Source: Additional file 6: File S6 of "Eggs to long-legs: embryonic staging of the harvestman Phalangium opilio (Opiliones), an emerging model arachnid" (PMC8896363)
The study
The authors build a staging system for the daddy-long-legs Phalangium opilio, following clutches from egg laying to adulthood with time-lapse imaging, confocal microscopy, in situ hybridization and antibody staining. Adults were collected in Madison, Wisconsin, and eggs were incubated at 26 °C, on moist coconut fiber or damp paper.

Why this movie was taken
It is part of the description of post-embryonic development. A single untreated hatchling is filmed alive during its first molt, from postembryo (the authors' term for the hatchling) to first instar. The view is one greyscale panel with no fluorescent marker or stain described; brightness is simply the appearance of the animal and its surroundings. The material around it is not identified in the caption. Each frame corresponds to a 10 s interval; 69 frames, so about 11 to 12 min. No clock is printed, and the exact age at the first frame is not stated. Scale bar 1000 µm.

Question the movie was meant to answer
How does the animal's body, appendages and posture change during the first molt, and over what time?

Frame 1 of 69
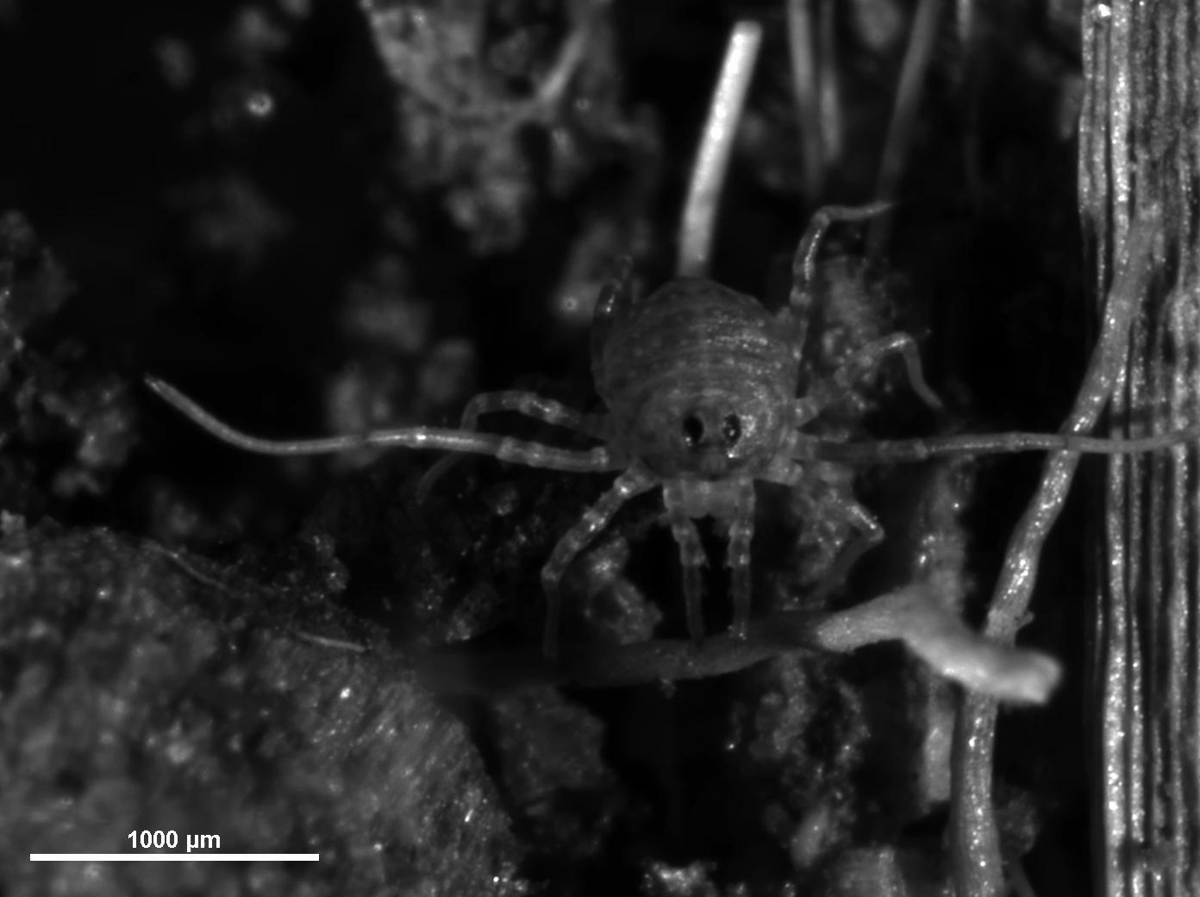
The animal is a *Phalangium opilio* hatchling, about to show how an arachnid leaves a cuticle that cannot grow with it. Its prosoma carries the eyes, chelicerae, pedipalps and four pairs of walking legs, joined broadly to a segmented opisthosoma. In arachnid molts generally, ecdysteroids make the epidermis detach from the old cuticle and secrete a folded new one beneath. Hemolymph pressure and muscle contractions then split the old layer and work the body and appendages free, before the soft new cuticle expands and hardens. The movie tests how posture, limbs and body shape change during this process.

The hatchling faces us head-down, with its dark-pigmented eyes developed and transverse segmental bands crossing a rounded opisthosoma roughly 0.7 mm across. The pedipalps point forward, flanking the chelicerae. The very long side-reaching pair is probably legs II, the sensory "feelers" of harvestmen; one spans about 1.6 mm. The other legs are bent, and several fade out of focus.

No split or loose old cuticle is clear yet, so I cannot tell whether apolysis is complete or how far shedding has begun. The limbs are already spread rather than packed against the body, which may brace the animal, though one frame cannot show this.

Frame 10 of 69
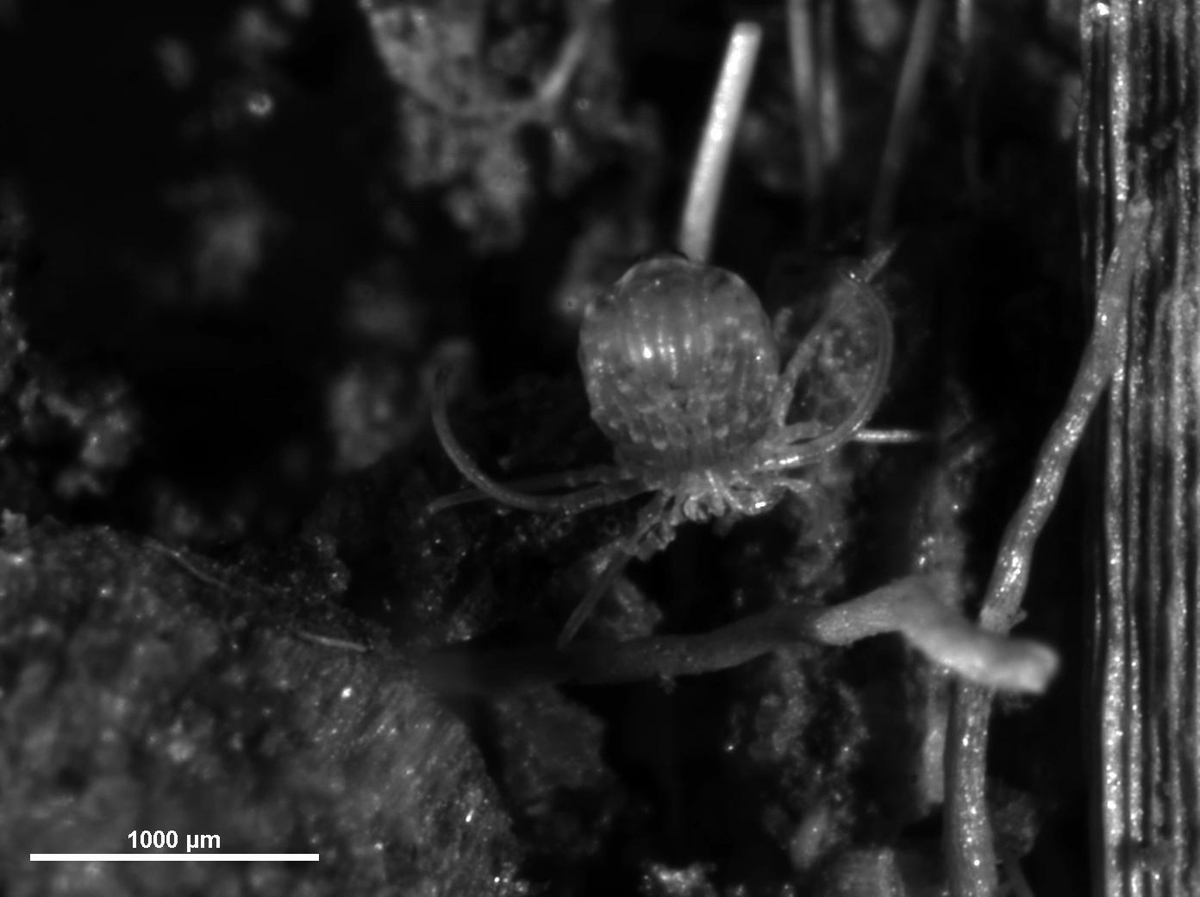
The hatchling has begun ecdysis: after about 20 s of stillness, its new body heaves out of the old cuticle within the next minute or so. First the long legs II swing back from their sideways reach. Then the mouthpart region bulges, the prosoma pushes forward, and the body rears until the eyes roll back out of view by frame 10. The swollen, paler surface now facing us is probably the underside, its lengthwise ridges probably being folded limbs packed side by side and running down into the crumpled old skin.

The old leg sheaths still splay around that base, so the limbs are probably only partly withdrawn, and the spread stance seems to have anchored the skin, as suggested earlier. Such rapid bulging fits hemolymph pressure forcing open an already detached cuticle, with muscles then pulling the body out; apolysis was therefore probably complete at the start. The split itself is not resolved: the bright surface that shows behind the eyes at about 70 s could be loosened old cuticle, or simply the opisthosoma seen at a steep angle.

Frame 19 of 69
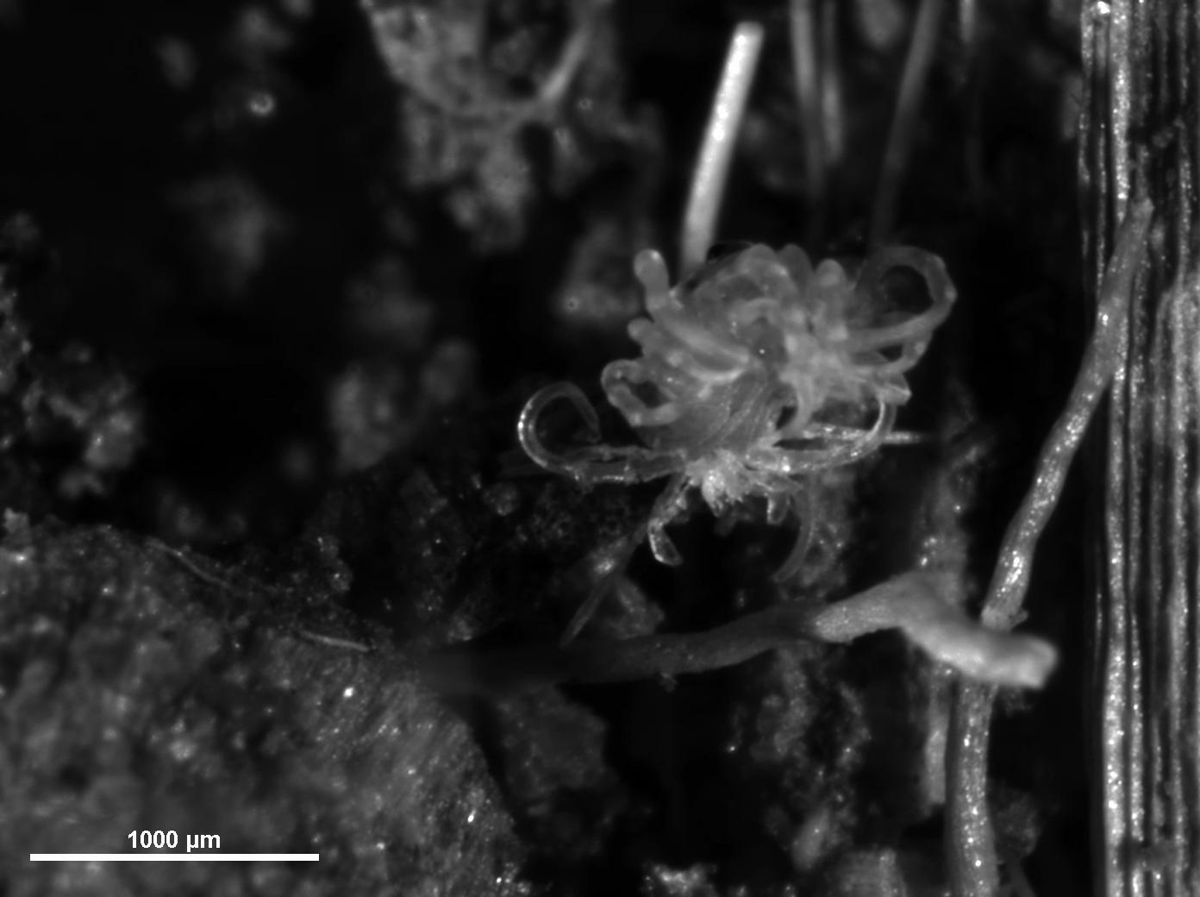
The hatchling is now drawing its long legs out of the old skin, and the freed stretches buckle into loops. It first stretches about 10 s further out of the exuvia. Over the next 20 s the smooth, ridged surface breaks into lobes, and by about 50 s bent limbs bulge out on both sides. By frame 19 they form arches and open coils, while strands still run from the body into the crumpled skin, so the leg tips are probably still held there.

Such bending suggests the new cuticle is still soft, letting legs slide through narrow sheaths. Muscle pull and hemolymph pressure probably share the work, though neither is visible. The abrupt unpacking could also mean that a thin covering gave way; I cannot resolve one. The old sheath of one long leg curls from a wide arc into a hook, probably as the limb inside withdraws and stops supporting it.

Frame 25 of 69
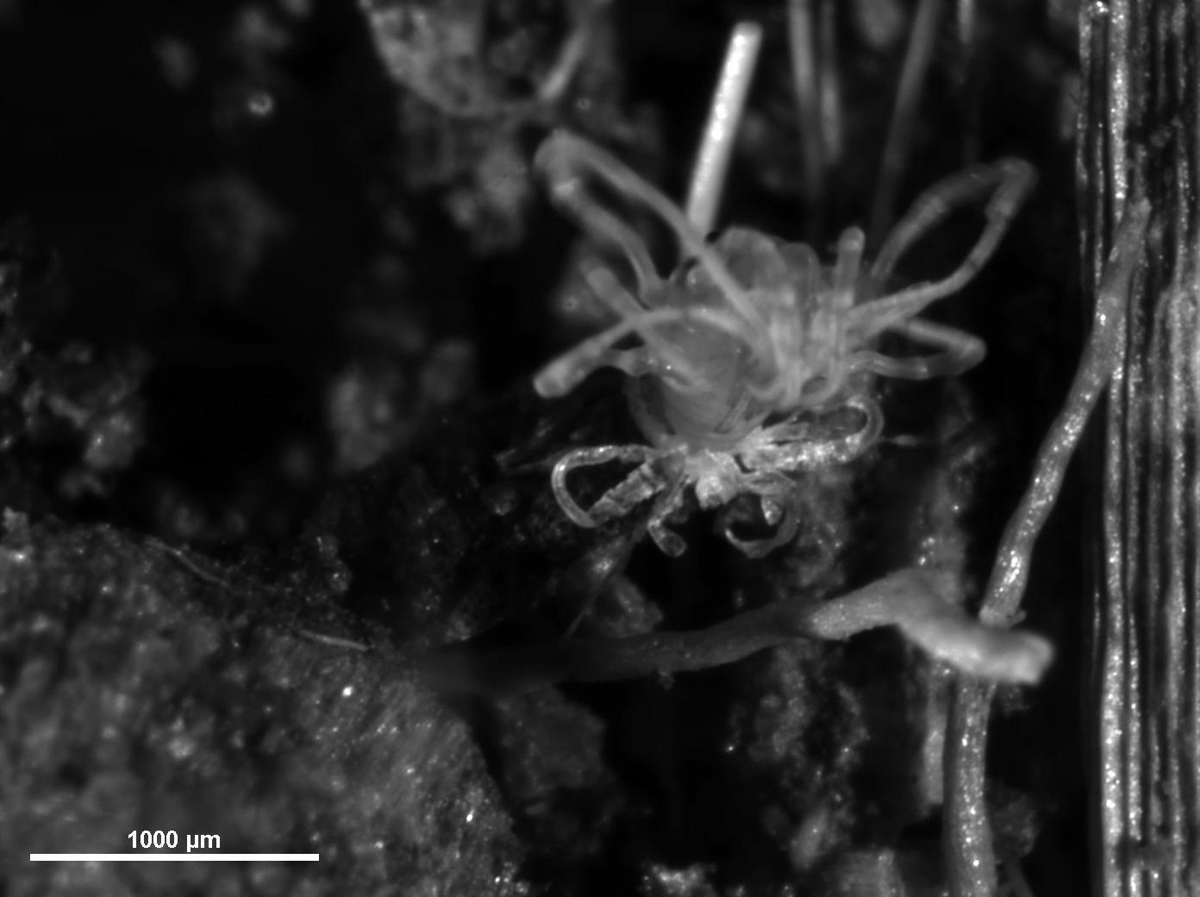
The hatchling is now hauling most of its leg length out of the old skin, and its limbs change from soft coils into long, jointed struts. The legs surge outward in the first 10 s, partly recoil, then lengthen steadily for about 30 s. In the last 10 s they spread up and away from the exuvia, uncovering the rounded opisthosoma. The surge and recoil could reflect a pulse of hemolymph pressure or a muscular heave; the movie cannot separate them.

The loops have opened into hairpins with sharper bends, probably at joints, so pressure and muscle tone may be shaping the limbs before the cuticle hardens. Their far ends run back behind or beside the body, so I cannot say that the tips are free. The long side-reaching sheath folds inward and creases crosswise around frames 24 to 25, supporting the earlier idea that it collapses as its leg withdraws. The opisthosoma still sits against the exuvia, so shedding is probably incomplete.

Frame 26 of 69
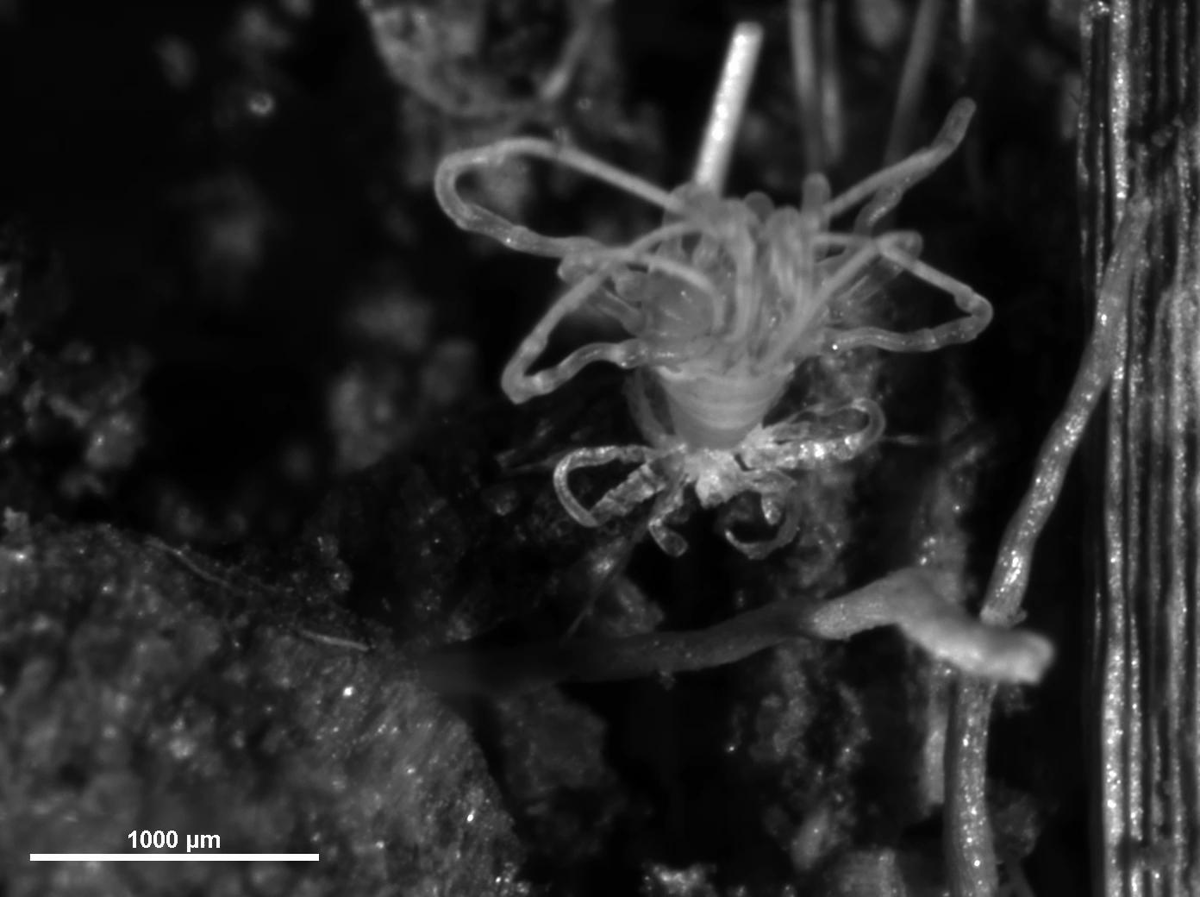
The hatchling makes another sudden heave, lifting its body away from the old skin while its legs unfold further. Within 10 s the leg bundle shifts headward, exposing a tapering, cross-banded region about 0.25 mm long above the exuvia. This is probably the rear opisthosoma sliding out, its bands matching the segments seen at the start, though its bright upper edge leaves open a sleeve of old cuticle. Either way, the rounded surface I called the opisthosoma at frame 25 was not all of it.

The legs spread into wider, slimmer hairpins, one reaching about 0.35 mm farther sideways. The shed sheaths hardly move, so the exuvia is still acting as a fixed anchor, and those sheaths are probably largely empty. Such an abrupt step suggests a pressure pulse or muscular heave overcoming friction. The far leg segments still bend back toward the underside, so some tips may remain held, and the narrow lower end still meets the exuvia.

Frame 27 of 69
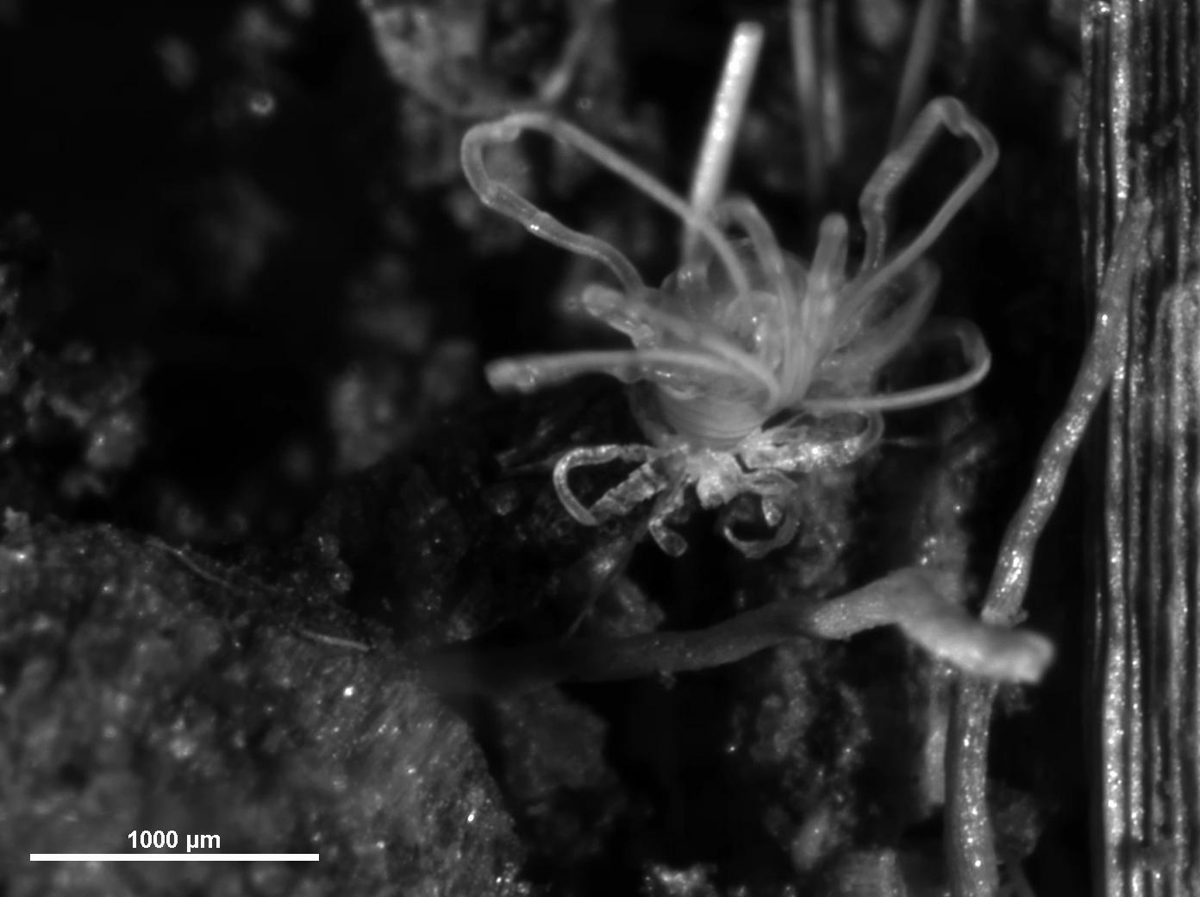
The hatchling now tips its body while the far ends of its legs stay gathered, opening the leg bundle into a fan within 10 s. Slender leg stretches, probably the distal tarsi, converge beside the opisthosoma just above the exuvia. Each visible hairpin runs outward from there, bends, and returns to the body as a thicker, jointed stretch. This strengthens the idea that the tips are the last parts held, though I cannot tell whether old cuticle grips them or they are just clinging together.

The opisthosoma leans away from this gathering point, and its cross-bands become broader arcs that look shortened, more likely through tilting than contraction. The bright edge above them no longer forms a continuous rim, so it was perhaps the overlying leg bundle's border rather than a sleeve of old cuticle. The exuvia barely moves, which suggests that body muscles lever the hatchling against it, perhaps with hemolymph pressure keeping the soft legs extended.

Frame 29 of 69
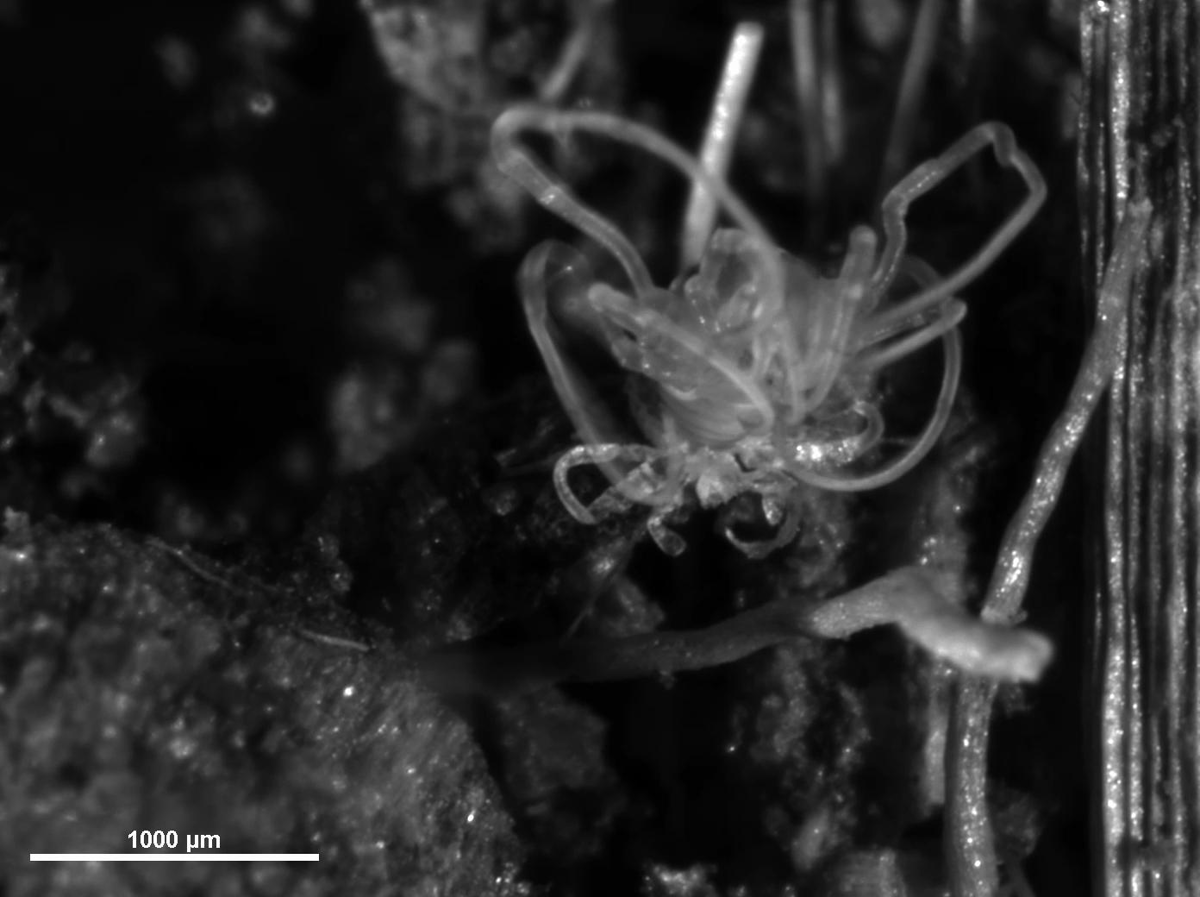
The hatchling rocks rather than simply pulling outward, and the two legs of what is probably one pair now break out of the gathered bundle. In the first 10 s the body pitches so that the banded opisthosoma is foreshortened and a row of rounded lobes, perhaps folded mouthpart appendages or limb bases, comes into view. In the next 10 s it tips back, the opisthosoma shows again, and a lower leg on each side springs from a narrow hairpin into a wide arch, its far end curving down to or behind the exuvia.

The other legs still converge beside the opisthosoma, so my idea of one shared holding point for the tips was too simple; legs can leave it separately. The smooth, springy arches suggest slender distal segments still flexible under soft cuticle, with strain released as a grip slips. Whether these two tips are free or still sheathed is hidden. The exuvia remains fixed, so rocking probably loosens the remaining legs by alternating the direction of pull.

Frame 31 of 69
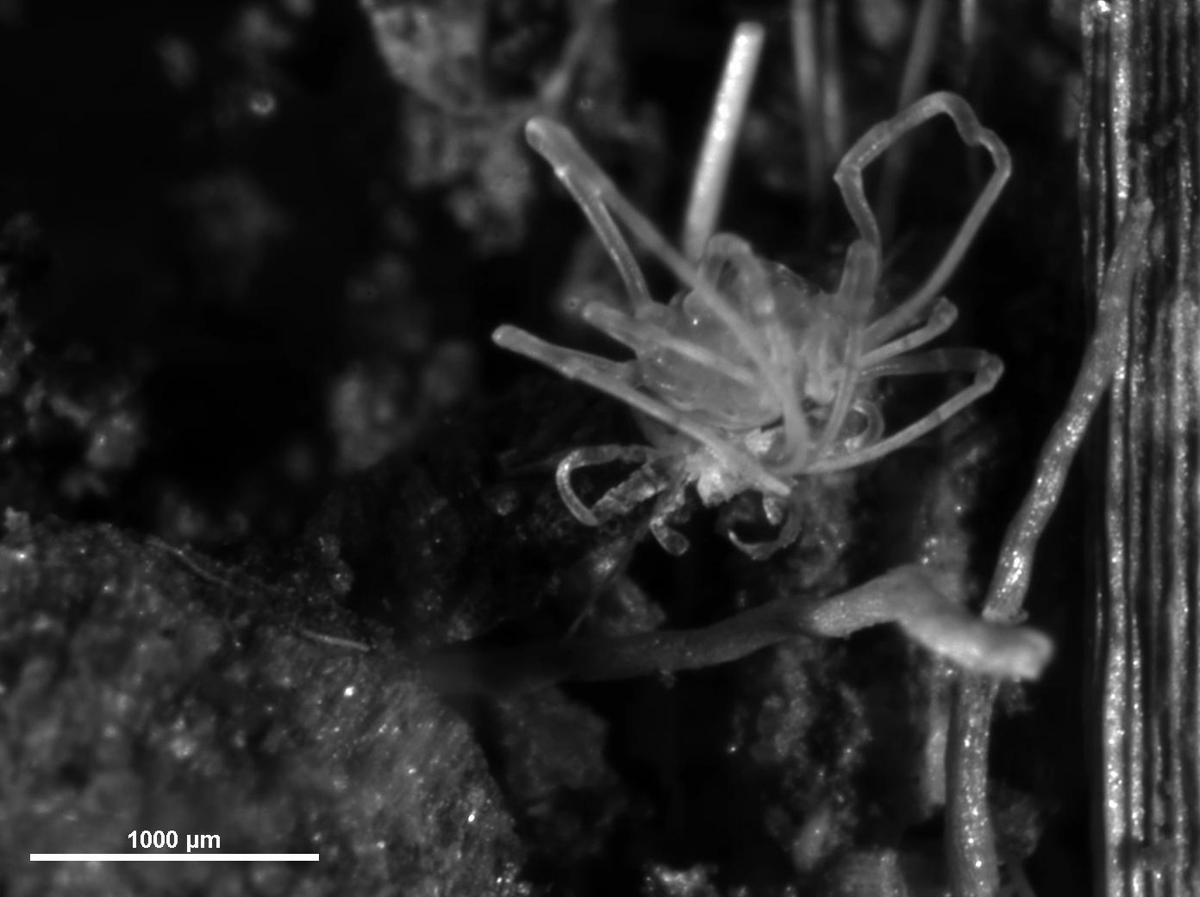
The hatchling has probably freed at least one leg tip: the lower leg that arched down behind the exuvia now crosses in front of it and ends in a visible tapered point. A tip held in a fixed sheath could not easily make that swing, although contact with the old skin still hides whether it is completely clear. The body first pitches again, fast enough to blur several legs, then settles back over the next 10 s with the opisthosoma exposed and a dark gap along much of its lower edge. The trunk may therefore be nearly clear, leaving mainly the legs in contact with the exuvia.

Both lower legs change from wide arches to straight stretches meeting at sharp bends. The earlier arches were thus probably elastic bending under load, with hemolymph pressure or muscle tension now straightening the limbs. Several other legs still converge on the exuvia, so their tips may be held, or may be pushing against it.

